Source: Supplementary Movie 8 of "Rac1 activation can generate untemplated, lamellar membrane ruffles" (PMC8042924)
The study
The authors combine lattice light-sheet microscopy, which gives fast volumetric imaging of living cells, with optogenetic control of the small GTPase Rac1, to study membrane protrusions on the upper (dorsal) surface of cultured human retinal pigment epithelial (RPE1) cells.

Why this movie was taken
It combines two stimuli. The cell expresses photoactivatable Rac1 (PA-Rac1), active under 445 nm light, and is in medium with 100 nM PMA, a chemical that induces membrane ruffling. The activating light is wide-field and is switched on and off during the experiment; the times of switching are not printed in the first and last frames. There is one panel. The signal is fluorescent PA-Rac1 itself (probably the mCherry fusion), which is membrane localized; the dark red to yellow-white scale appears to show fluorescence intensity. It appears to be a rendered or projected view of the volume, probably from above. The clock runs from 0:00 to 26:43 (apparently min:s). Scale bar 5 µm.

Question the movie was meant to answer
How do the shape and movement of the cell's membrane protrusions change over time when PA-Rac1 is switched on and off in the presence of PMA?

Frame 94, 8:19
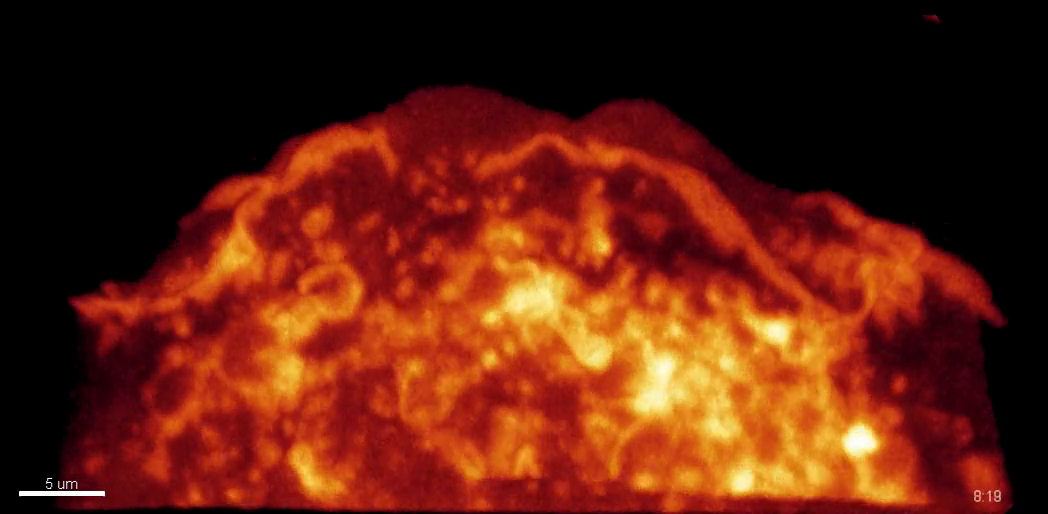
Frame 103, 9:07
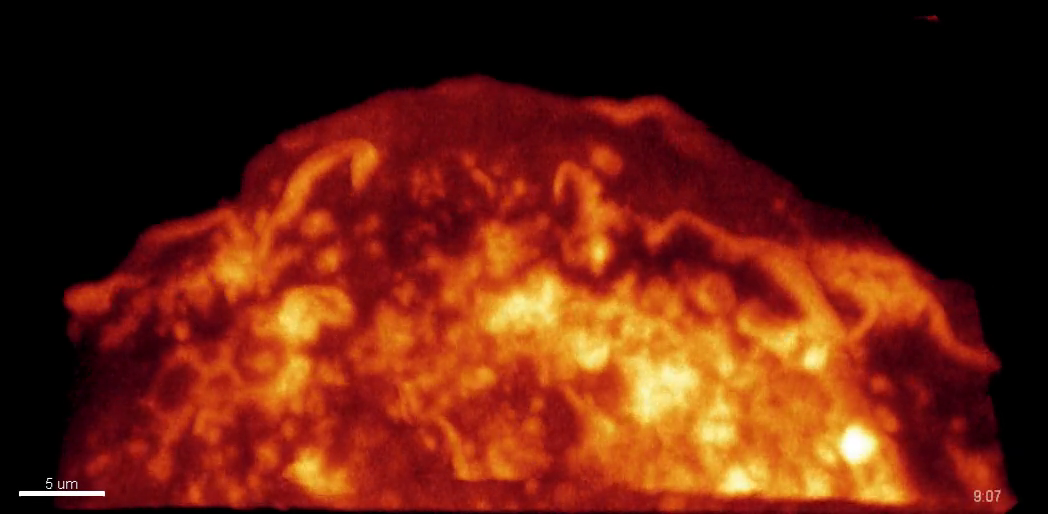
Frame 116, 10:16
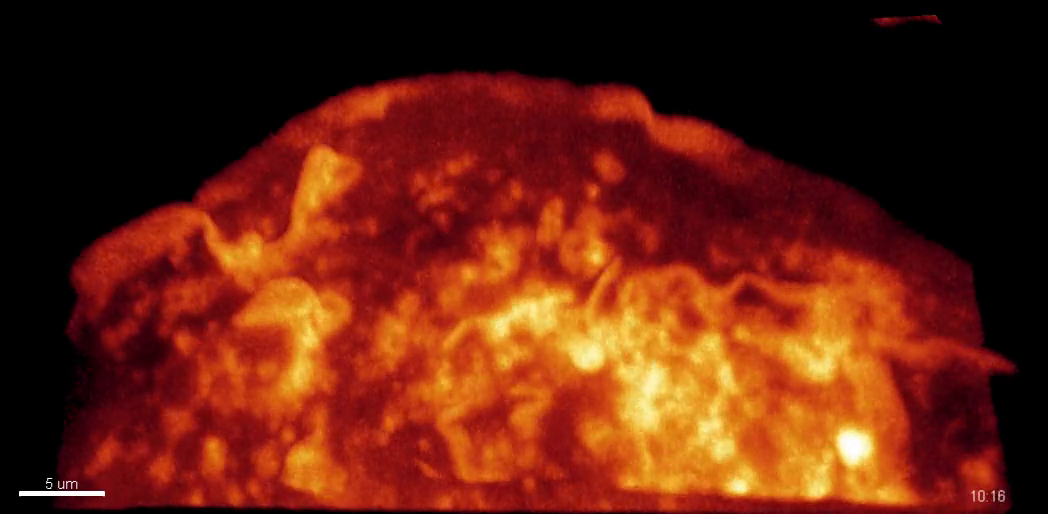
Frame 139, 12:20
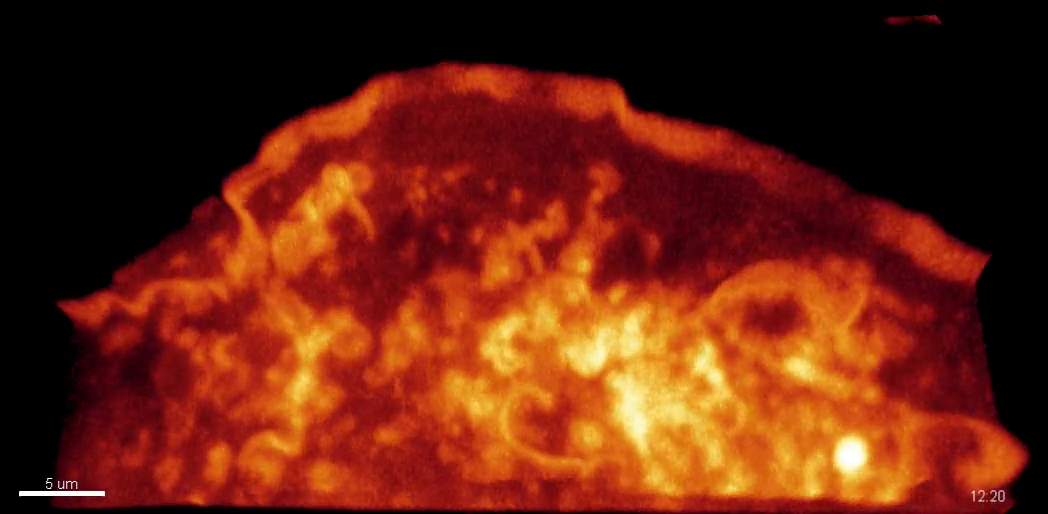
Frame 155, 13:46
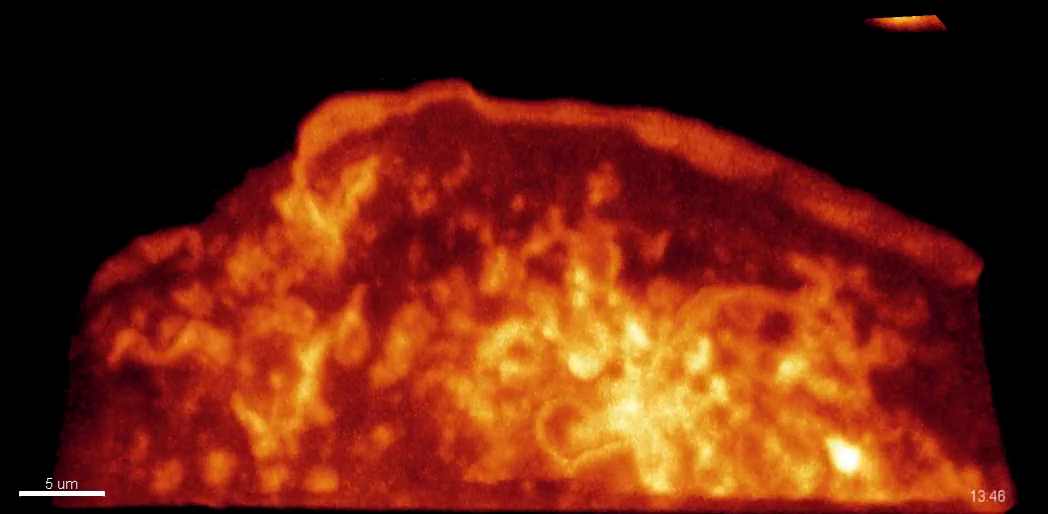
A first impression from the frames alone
Edge curling and edge spreading come apart, with curling following the light and flat spreading continuing in the dark. The cell curls a long rim in the second and third light periods (complete by 6:58 and 12:57). It spreads a broad flat lamella mostly in the dark (7:25 to 9:55), and keeps that area after 14:30 while its ruffles vanish. Textbook Rac1-WAVE-Arp2/3 signalling drives both extension and ruffling, so losing one but not the other is not explained by a simple on/off switch. Sustained Rac1 may mainly make the edge lift, for instance by outrunning adhesion, while PMA or endogenous Rac1 supports flat extension. Light times come from matching to the study's Movie 10.

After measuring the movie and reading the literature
Cell edge spreads flat after its ruffle detaches
In one cell, the edge folded up into a long ruffle by the end of a light period and a thin flat sheet then spread beyond it in the dark, but this happened in only one of three dark periods, so it looks like the known cycle of edge lift-off and regrowth rather than separate control of curling and spreading.

The tests that would decide the cause could not be run: no 3D volumes, PMA-only cell, light-dead construct or adhesion probe is available. What can be counted is one cell with three light periods. Clear flat spreading in the dark occurred in one of its three dark periods.

Movie 8 carries no light labels, but Movie 10 shows the same cell from above with LASER ON/OFF printed. Registration confirmed the match, and the labels give light at 0-101, 309-386 and 565-844 s. The two clocks differ by up to about 40 s.

By the end of the second light period a long bright rim stands along the margin. It peels inward after light-off, and a thin rimless sheet grows beyond it for nearly three minutes in the dark. The edge advanced by a median 15 px, with 78% of positions moving out by more than 5 px. Movie 8 shows the same as a rise in projected area. This is not an artefact.

The general rule fails. The other dark periods gave median advances of 3 and 0 px. The furthest extension in the record is in the first light period, and the third opens near its peak. Rims were commoner in light overall (shift null 0.035), yet less common in light 2 than in the dark before it, and some stood in the dark. During light 3, with no switch, the margin extended, curled, uncurled and curled again, rim cover lagging extension by about a minute. That is a sequence, not two independent responses. Nor was area simply kept: about half of the gain was lost before the last light period ended, and the cell finished near its starting size. What holds is that, late in the record, the edge stays nearly still while rims disappear.

Movie 3, another cell, argues against Rac1 mainly lifting the edge: its flat area fell before light, rose 18-19% during light, rose for about 2 min more, then fell.

The best account is the known cycle in which a lamellipodium protrudes, lifts into a ruffle that travels inward, and is replaced. The paper describes lift-off, and Fig. 3c contains a dim flat advance, but footprint is not related to the light record in what I read. Extension and ruffling were already shown to be separable under PA-Rac1 in PC-3 cells, though both receded after light. What is left as new is one dark-phase advance after rim detachment, with PMA present. Slower net edge motion in light (null 0.038, one cell, uncorrected) leaves a light effect open. Roles for PMA, endogenous Rac1 and adhesion are untested.

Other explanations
1. Sustained Rac1 mainly lifts the edge, while PMA or endogenous Rac1 supports flat extension (first reader). For: net retreat in light, net advance in dark. Against: 1 of 3 dark periods; furthest extension is in light 1 and near-peak extension recurs in light 3; in Movie 3 light drives flat extension. Needed tests (PMA alone, light-dead, adhesion) cannot be run here. About 10%.
2. Residual PA-Rac1 activity and slow relaxation carry extension on after light-off. For: in Movie 3 flat area rises about 2 min more after light-off, then falls. Against: here the edge first retreats about 30 s, then advances for nearly 3 min until light returns. About 20% as a contributor, compatible with the main account.
3. Render, drift or segmentation artefact. For: tilted render, duplicates, changing background. Against: the top view of the same cell shows the advance directly. About 3% for the second dark period; larger for the exact area plateau.
4. General decline (bleaching, photodamage, PMA adaptation) explains the rimless still end. For: rims and edge motion both stop. Against: it coincides with the longest dark period and cannot be separated from it. Not excluded for the final phase.

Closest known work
Nearest: PMC4029798 (opened), PA-Rac1 in PC-3 cells. Same: outward extension, then curling of the extended edge into ruffles, are two dissociable activities; PI3K inhibition blocks the first and spares the second. Different: both occur in light and both recede after it; no PMA.
PMC8942371 (opened), HT1080 cells: Rac1-GTP is lowest at peak protrusion velocity and ruffles had limited Rac1-GTP. Same: high Rac1 need not coincide with fast advance. Different: PA-Rac1 activation prolonged protrusion and restricted retraction, against Rac1 mainly lifting the edge.
PMC10212538 (opened): review; ruffles occur when a lamellipodium lifts off the substratum.
PMC8203412 (search abstract only): PA-Rac1 ruffles in macrophages complete macropinosomes only after light-off.
LEFT AS NEW: one dark-phase flat advance after rim detachment, with PMA present, in one cell.

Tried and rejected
Raw Movie 8 area as footprint (rejected: tilted render). Fixed-threshold edge tracing in Movie 10 (background spikes move the edge), replaced by a threshold between local background and lamella level; its rim measure still falls at the end of light 3 as the lamella estimate rises, so rim values near 14-16 min are unreliable. Clock equality between movies (rejected). Opposite phase as proof of independence (rejected: lag analysis shows a sequence). Matching Fig. 3c to one line of this cell (resemblance only). Movies 4 and 5 as replicates. Searches in checks gave nothing closer. Correction to my first draft: the Movie 3 rise in light is about 18-19%, not 16%.

